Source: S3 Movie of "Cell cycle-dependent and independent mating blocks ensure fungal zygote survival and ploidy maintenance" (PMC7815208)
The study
The authors film Schizosaccharomyces pombe cells through mating, induced by nitrogen starvation, and test what the meiotic signalling proteins Mei3, Pat1 and Mei2 do in zygotes, the cells formed when two partner gametes fuse. In the established pathway, Mei3 inhibits the kinase Pat1, which in turn inhibits the RNA-binding protein Mei2.

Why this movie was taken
Inhibiting Pat1 is the only known molecular function of Mei3, so the authors compare cells with and without mei3 when pat1 is absent. Deleting pat1 alone is lethal, so mei2 is deleted as well. Left panel: pat1Δ mei2Δ. Right panel: pat1Δ mei2Δ mei3Δ. Both are DIC (transmitted light) with no fluorescent marker; cells are on agarose pads without nitrogen. The printed clock (hr:min) runs from 00:00 to 24:00 over 145 frames, about 10 min per frame. Scale bar 5 µm. Yellow arrowheads, where present, were added by the authors.

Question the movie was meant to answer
What do zygotes of each genotype do after partner cells fuse, and does it differ with and without mei3?

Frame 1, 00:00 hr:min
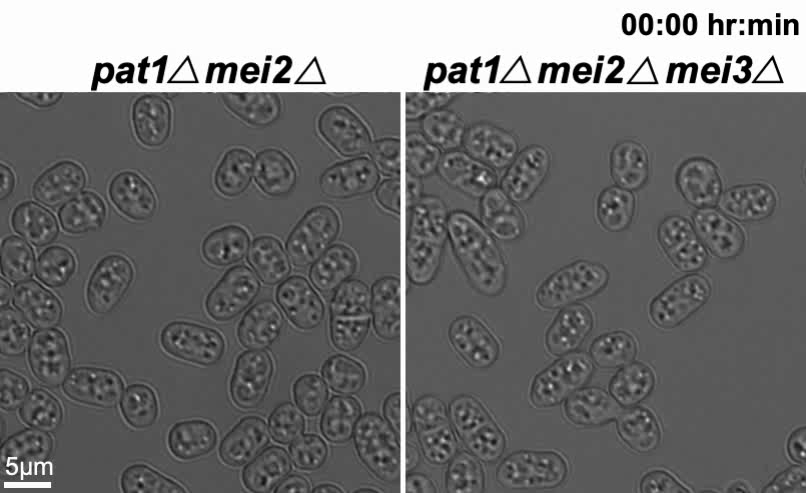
These are starved fission yeast, a haploid that mates only when nitrogen runs out. Starved cells normally finish their divisions short, arrest in G1 and exchange pheromones with the opposite mating type, P or M. Partners then grow toward each other, digest the wall between them and fuse. In wild-type zygotes, factors from both parents together switch on mei3. Mei3 inhibits Pat1, which frees Mei2 to drive meiosis and sporulation, and the zygote stops mating and dividing.

Here both strains lack Pat1 and Mei2, so neither should be able to enter normal meiosis. If inhibiting Pat1 is all Mei3 does, losing mei3 as well should change nothing. Any difference between the panels in what zygotes do, such as growing, mating again or dividing, would point to a Pat1-independent role.

For now, both populations look mostly unmated. The cells are short, rounded rods, as expected after starvation-induced divisions, and some are still completing a division: one pat1Δ mei2Δ cell has a bright septum across its middle, and a few triple mutants show fainter cross-walls. One triple mutant low in the field already tapers into a smooth, granule-free contact with its neighbour, so mating has begun there. Most other touching cells show no projection and may simply be recent sisters. The internal granules are probably vacuoles and lipid droplets; without a marker, nuclei and mating type cannot be identified.

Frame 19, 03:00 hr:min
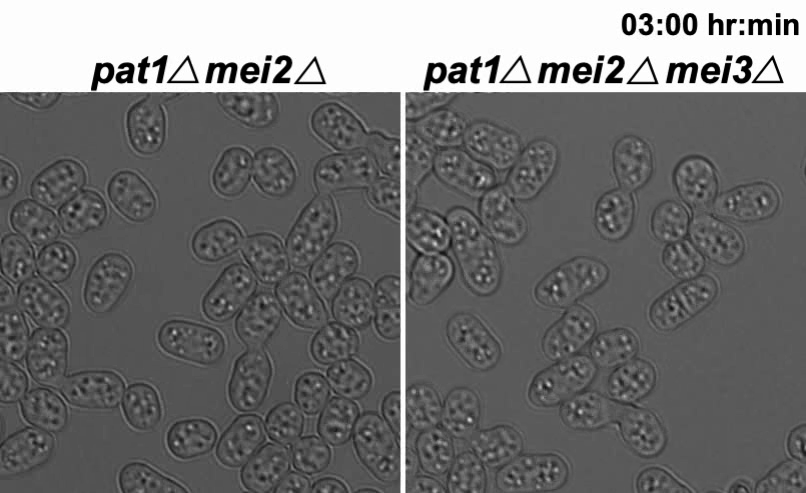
Cells of both genotypes are now finishing their last divisions and turning to mating, so the pheromone response works without Pat1 and Mei2, with or without Mei3. The septated pat1Δ mei2Δ cell has separated into two short daughters. Several triple mutants have also divided, and one is still laying down a septum across its middle.

Meanwhile, some neighbours have replaced rounded ends with tapered projections aimed at each other. In pat1Δ mei2Δ, two cells in the central cluster now meet tip to tip, and another has narrowed toward cells above it. A triple-mutant pair low in the field has formed a continuous-looking neck. Pheromone signalling probably gathers Cdc42-driven growth at the contact site, and wall digestion there then opens the way for fusion. That neck may already be open, but DIC alone cannot prove the cytoplasms have mixed.

I see no clear genotype difference yet, as expected if Mei3 acts only after fusion.

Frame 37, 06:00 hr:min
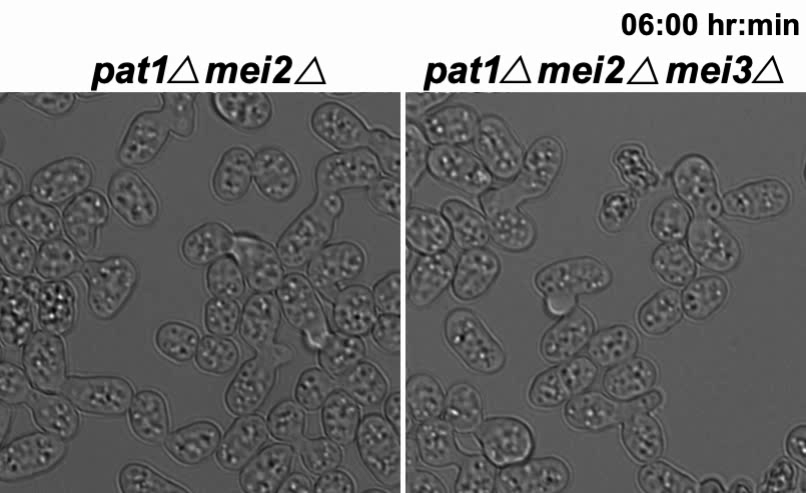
Fused partners in both genotypes have resumed growing instead of stopping, as expected if zygotes that cannot start meiosis keep polarised growth on. The tip-to-tip pat1Δ mei2Δ pair from 03:00 has merged into a continuous body, and its neck now pushes out a small lobe. A pair above it does the same. The triple-mutant pair low in the field also buds a rounded knob from its neck, which supports the earlier guess that it had fused. New pairs have joined too, such as the upper-left triple mutants. Growth from the neck probably means Cdc42 is active there, either for renewed mating or for vegetative outgrowth; shape alone cannot say which.

Not every zygote survives. Two triple mutants open a smooth, granule-free neck by about 04:00, bulge from it toward a third cell by 04:30, and collapse together at 04:40. A pat1Δ mei2Δ pair already joined by a broad neck turns coarse in both bodies between 05:30 and 06:00. Both pairs looked fused first, so shared cytoplasm explains the joint collapse. Wall digestion at a new contact is a possible cause, since imprecise digestion is known to lyse mating cells (PMC9671092), but no breach is visible. Some unmated cells are still dividing, and I see no clear effect of mei3 yet.

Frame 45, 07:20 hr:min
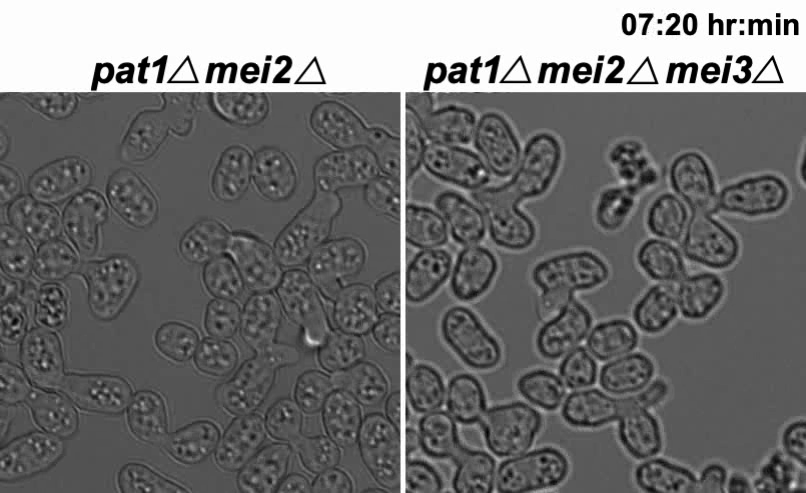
Growth from the necks of fused cells continues in both genotypes, but slowly. The knob on the low triple-mutant pair lengthens into a short, clear-sided tube, and the lobe on the central pat1Δ mei2Δ pair extends slightly. Neither has a septum that I can see, so remating and vegetative growth both remain possible.

In the upper-right triple mutants, the fused pair's neck bulges sideways and presses its tip against a neighbouring rod. The rod keeps its own closed end, so this looks like a zygote contacting a possible third partner, not a third fusion. The focus of that panel shifts at 07:20, which blurs the contact.

One septated triple mutant splits into two daughters between 06:10 and 06:30. This separation is abrupt, as expected when glucanases dissolve the septum and turgor pushes the new ends outward. The two dying pat1Δ mei2Δ cells shrink further, consistent with lost turgor. There is still no secure genotype difference.

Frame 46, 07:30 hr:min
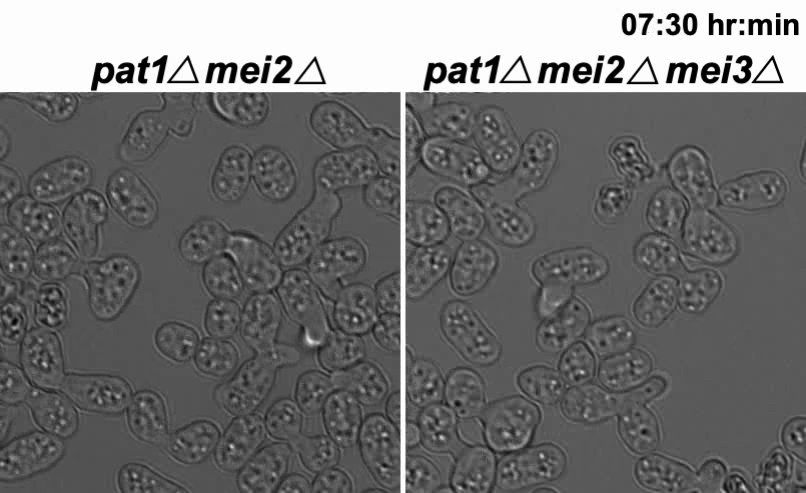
Little growth is expected in ten minutes, and zygotes of both genotypes look essentially unchanged. Most of the apparent change in the triple mutants comes from their panel returning to focus, so the altered outlines and granules are not a cell response.

The sharper view does clarify the low triple-mutant pair. Its neck outgrowth now looks continuous with the fused body, with no visible septum and at least one granule inside. The zygote therefore seems to be extending its own cytoplasm into a new arm, probably by delivering membrane and wall enzymes to the tip. This does not show whether the arm is seeking a mate or growing vegetatively.

In the central triple-mutant pair, a pale, smooth lobe sits beside the junction. It could be neck growth or material released through a weak wall; DIC alone cannot decide. The upper-right zygote's neck bulge still touches the neighbouring rod, whose end is closed, so no third fusion is seen there. There is still no secure effect of mei3.

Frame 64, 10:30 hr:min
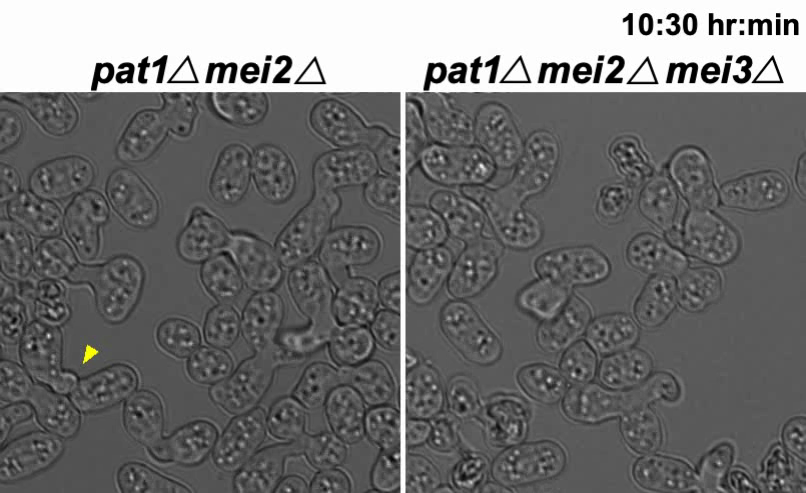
Zygotes lacking Mei2 can leave the fused state by dividing. In the pat1Δ mei2Δ zygote marked by the authors from 09:00, a faint line crosses the neck by about 09:40 and is still there at 10:00. At 10:10 the arms come apart abruptly: one has a rounded end, and a small rounded knob of neck stays on the other. By 10:30 the freed arm has swung away. A cross-line followed by sudden rounding fits a septum that glucanases then digested, although mitosis cannot be seen in DIC. Division would require cell-cycle re-entry, but one zygote cannot show that Mei3 is responsible.

Other fused cells keep growing. In pat1Δ mei2Δ, a process curves toward the central zygote's lobe, and the upper cluster forms a new pointed tip, which may be renewed mating. The low triple mutant's arm lengthens slightly and hooks. The pale lobe on the central triple-mutant pair has broadened and kept a firm edge, favouring growth over released material.

Two neighbouring fused pairs of triple mutants die. One is coarse by 08:10; the other collapses by 08:30, leaving its smaller partner smooth and emptied-looking across an open neck. A failed attempt to mate again could cause this, but no breach is visible.

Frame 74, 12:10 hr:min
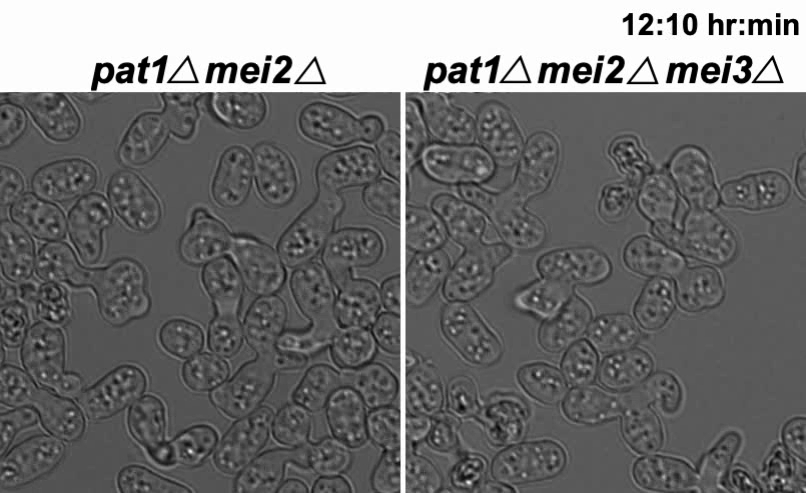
Zygotes without Pat1 and Mei2 are still dividing while unfused cells keep mating. In pat1Δ mei2Δ, a second zygote, at the upper edge, splits. A thin line crosses its neck from about 10:20 and is distinct by 10:50; between 11:20 and 11:30 the partners round up against each other, and the neck stays on one of them as a knob. This is the same sequence as in the marked zygote, whose freed arm now lies further from its knob. It fits a septum built near the fusion neck and then digested, though nuclei are unseen. In the lower pair, a dark body abruptly interrupts the smooth neck at 11:30; this could be a division or neck damage. Below the central zygote, two neighbours join between 10:30 and 11:20 through a broad, granule-free neck, probably a new fusion.

The long-necked zygote on the left sprouts bumps on one partner, and by 12:10 one forms a broader lobe. Polarity patches are probably shifting before growth settles at one site.

In the triple mutants, the low zygote's hooked arm widens into a rounded, cell-like compartment, without clear separation. Apparent zygote divisions are so far only in the strain with mei3, but too few to show an effect.

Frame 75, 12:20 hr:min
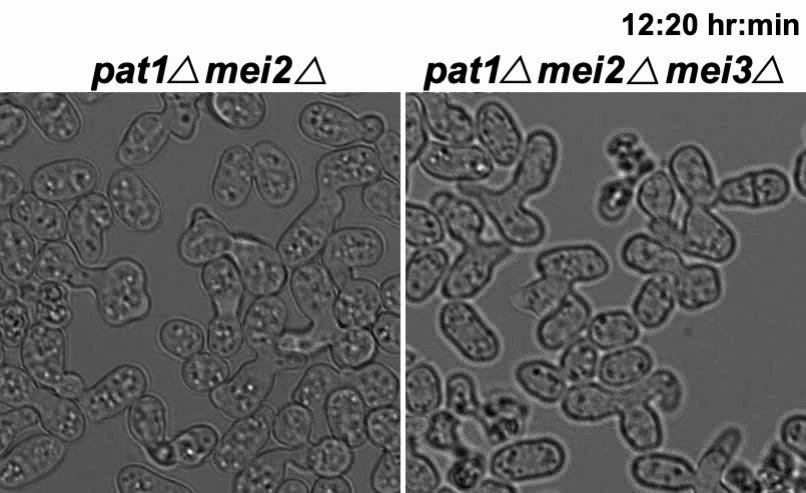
Ten minutes bring no secure growth, fusion or separation in zygotes of either genotype: the pat1Δ mei2Δ cells keep their necks, knobs and lobes, while the darker outlines and granules throughout the triple mutant come from a focus change.

That new focal plane still helps in reading the triple mutants. A rod touching the upper-right cluster shows a distinct cross-wall, only hinted at in the previous frame, so at least one cell there is probably still dividing. It looks like an ordinary rod rather than a fused pair, so it does not show a zygote dividing without Mei3.

The low zygote's hooked arm remains broadly connected to both partners, with no visible septum, making it more likely an extension of shared cytoplasm than a separate cell. The upper-left zygotes also keep side arms at their necks, consistent with polarised growth after fusion. The central pair's lobe loses its bright rim and looks faint and ragged, probably because it lies at another depth; lysis is not established.

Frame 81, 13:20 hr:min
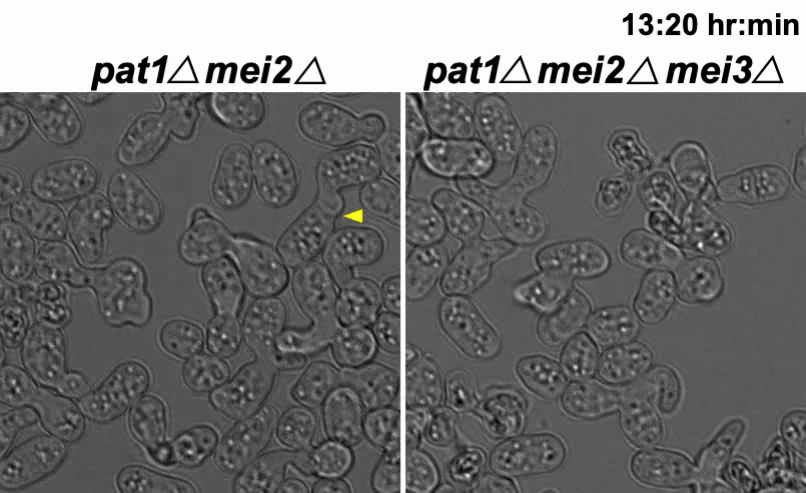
A cluster of triple mutants abruptly dies between 13:10 and 13:20. The two arms of the upper-right zygote and the smaller cell beside them, whose narrow end lay against the lower arm, lose their smooth outlines together: the upper arm looks emptied, the lower arm turns coarse, and dark, shrunken material fills the junction. Such synchronous collapse suggests that they shared cytoplasm, so one breach released turgor from all of them. The rod touching the neck on the other side stays intact, so it had not joined. The smaller cell may have been a third partner, or the breach may have come during an attempt to fuse with it; DIC cannot decide. Either way, this zygote lacking Mei3 may have tried to mate again.

In pat1Δ mei2Δ, the authors mark a second zygote from 13:10. A side bump was already on its neck at 12:10, and at 13:20 a faint arc appears across the neck. This could precede division, but it is too weak to call a septum, and nothing has separated. The left zygote's lobe extends a little further.

Back in focus, the central triple mutants' lobe is intact, pointed and granule-filled, so its ragged look at 12:20 was not lysis.

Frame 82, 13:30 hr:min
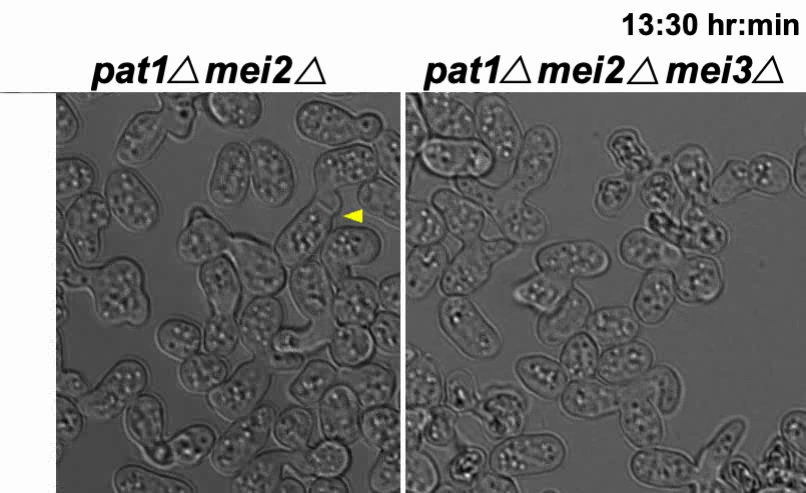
The marked pat1Δ mei2Δ zygote has built what is probably a septum. A straight bright line now crosses it where the neck meets the lower partner; ten minutes earlier there was only a faint arc in the neck. The two sides are still attached and no nuclei are visible, but a wall at this place suggests that the zygote has re-entered the cell cycle and placed its division plane at one end of the fusion neck. The lobed zygote on the left is essentially unchanged. The blank strip beside it comes from image realignment, not lost cells.

Around the collapsed triple mutants, two turgor-driven changes unfold. The rod with the cross-wall splits into two daughters with a notch and rounded end between them. This confirms the division suspected at 12:20 and suggests that glucanases have just digested its septum. It looks like an unfused cell, so it says nothing about zygotes lacking Mei3. Beside it, the dead zygote's upper arm, smooth and emptied-looking at 13:20, has shrunk and turned coarse, consistent with its wall relaxing after turgor was lost.

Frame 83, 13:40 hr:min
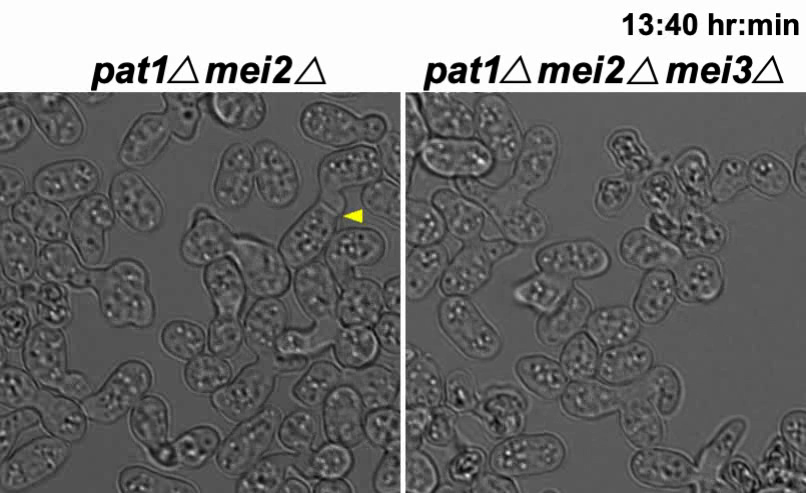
Zygotes of both genotypes hold their shape over these ten minutes, as expected when wall growth adds little per frame. The left side of the pat1Δ mei2Δ field is back after the realignment, so the long-necked zygote can be seen whole again. Its rounded partner still joins the lobed one through an open-looking neck with granules inside and no visible septum. The lobes therefore still look like growth from one shared cell, not daughters. Shrunken, coarse cells nearby remain dead, probably those lost earlier.

In the marked zygote, the line seen at 13:30 is still in place and slightly sharper, crossing the lower partner's end of the neck from side to side. Its persistence favours a septum over a chance row of granules. The partners have not come apart, consistent with a wall that must thicken before it is cut.

Among the triple mutants, the two daughters of the rod that split at 13:30 now look rounder and more clearly separate, consistent with turgor reshaping their new ends. The collapsed cluster stays shrunken, and no triple-mutant zygote visibly divides.

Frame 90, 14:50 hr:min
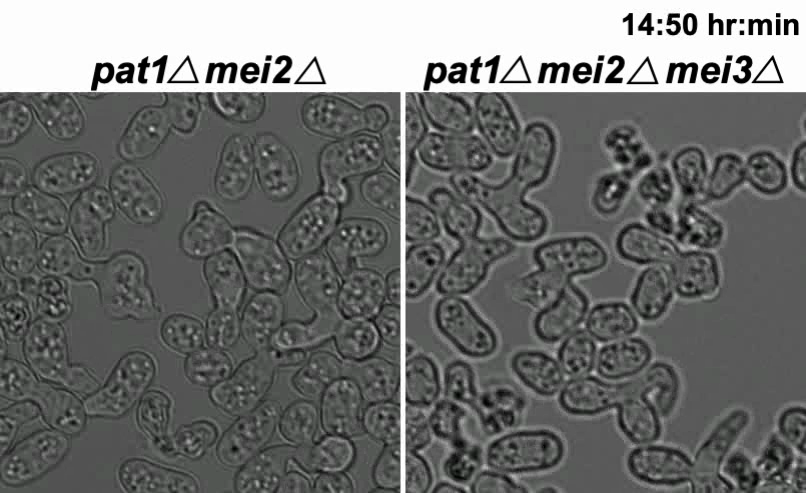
The marked pat1Δ mei2Δ zygote divides. The septum seen since 13:30 stays across the lower end of the neck through 14:30. At 14:40 the lower partner already has a rounded end, and by 14:50 a small bright knob caps the neck left on the upper partner. About an hour of septum maturation followed by abrupt rounding fits glucanase digestion and turgor. This is the third pat1Δ mei2Δ zygote to split near its neck, so without Pat1 and Mei2 a zygote carrying mei3 can re-enter division, though nuclei remain unseen. The freed arm of the first one has meanwhile drawn its end out into a taper, so a division product can resume polarised, mating-like growth.

The lower pat1Δ mei2Δ pair with the interrupted neck shrinks and turns coarse on both sides by about 14:20, favouring neck damage with shared cytoplasm over division.

Triple-mutant zygotes keep their necks and arms, without a visible division; their darker outlines at 14:50 are a focus change.

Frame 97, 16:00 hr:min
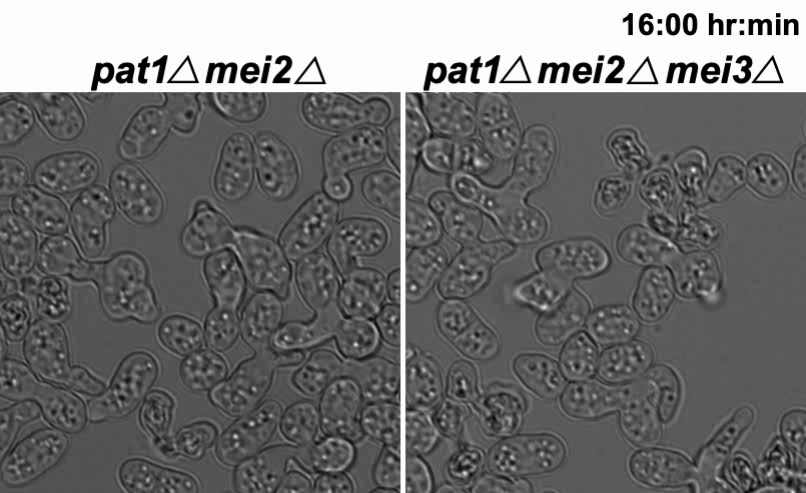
Even after 15 hours of starvation, unfused-looking triple mutants still build division walls. The lone rod left of the central zygote shows no cross-wall at 15:40, then a septum across its middle at 15:50 and 16:00, in both focal planes. Two rods in the upper-left group do the same, one showing a septum from 15:00 and the other by 15:50. A contractile ring has probably guided wall synthesis inward in each. Losing mei3 therefore does not block septation itself, but no triple-mutant zygote visibly divides. The zygote below the collapsed cluster instead pushes out a small, out-of-focus bud.

In pat1Δ mei2Δ, the marked zygote's separation holds. The knob left on the upper partner rounds into a smooth bulb, with the lower partner set apart, consistent with turgor reshaping a resealed end. The daughters of the first divided zygote both keep growing: the freed arm's tapered tip swells into a pale, granule-free end, and its sister's knob is drawn out into a narrow process. Both look like renewed mating projections, though vegetative growth is possible. The left zygote's lobes fill out slightly.

The triple mutants' central lobe looks sharper mainly because focus shifts.

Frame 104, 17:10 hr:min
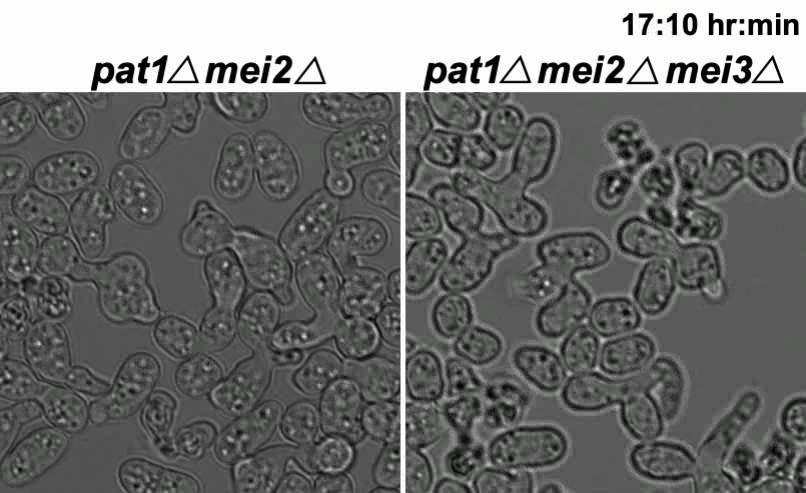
The septated triple mutant completes its division, so cells lacking Mei3 can still make and cut a septum late in starvation. The cross-wall seen from 15:50 stays in place through 16:50. By 17:00 the rod is notched there, and by 17:10 two daughters with rounded ends have moved apart. One of the upper-left rods, septated since 15:00, had already split by 16:30. Waits of an hour or more followed by quick rounding suggest that the septum must mature before glucanases cut it and turgor bulges the new ends. These cells look unfused, however, and no triple-mutant zygote divides.

Zygotes of both genotypes remain joined and grow slowly. A long, narrow triple-mutant process at the lower edge lengthens, consistent with continued polarised wall growth, though its mating history is unclear. In pat1Δ mei2Δ, the left zygote's lobe now nearly touches a small neighbour; this could be a mating attempt or chance contact, and no fusion is visible. The marked zygote's bulb and separation persist.

The triple mutants' central lobe again fades only with focus and is intact at 17:00.

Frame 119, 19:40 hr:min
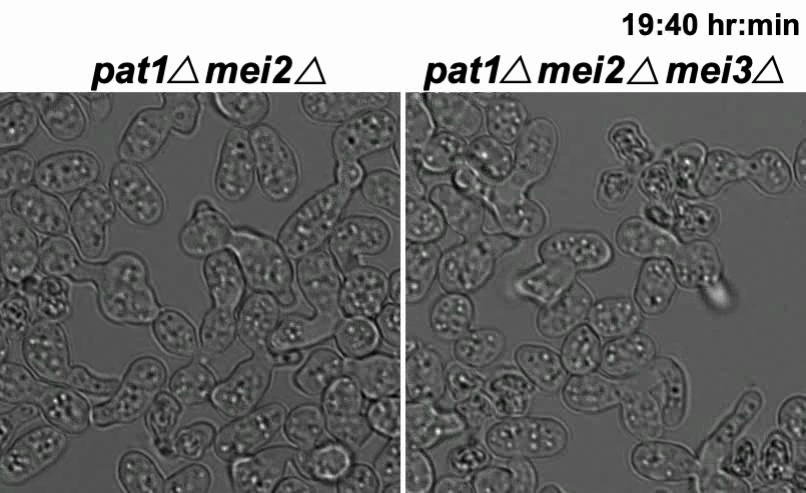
Both strains are still mating late in starvation, so the pheromone response outlasts Pat1 and Mei2 loss whether or not Mei3 is present. In the upper right, the two triple-mutant daughters of the rod that split at 13:30 grow pointed ends toward each other by 18:50, and by 19:40 a slender neck joins them. They have probably fused, though DIC cannot show the cytoplasms mixing. Sisters could do this if the strain is homothallic and one has switched mating type, as h90 cells do every other division (PMC13534971).

In pat1Δ mei2Δ, the lower daughter of the second marked zygote narrows its near end and presses it against the bulb on its sister, so the products of that division may be trying to mate again; ordinary tip growth into a neighbour would look similar. The first zygote's daughters also extend, one as a long, narrow process beside the other. At the lower edge, a rod splits into two rounded cells by 17:50, consistent with septum cleavage in an apparently unfused cell.

The second septated upper-left triple mutant separates by 18:10. No triple-mutant zygote visibly divides. The out-of-focus bud below the collapsed cluster lengthens slightly, while other arms change little beyond focus shifts.

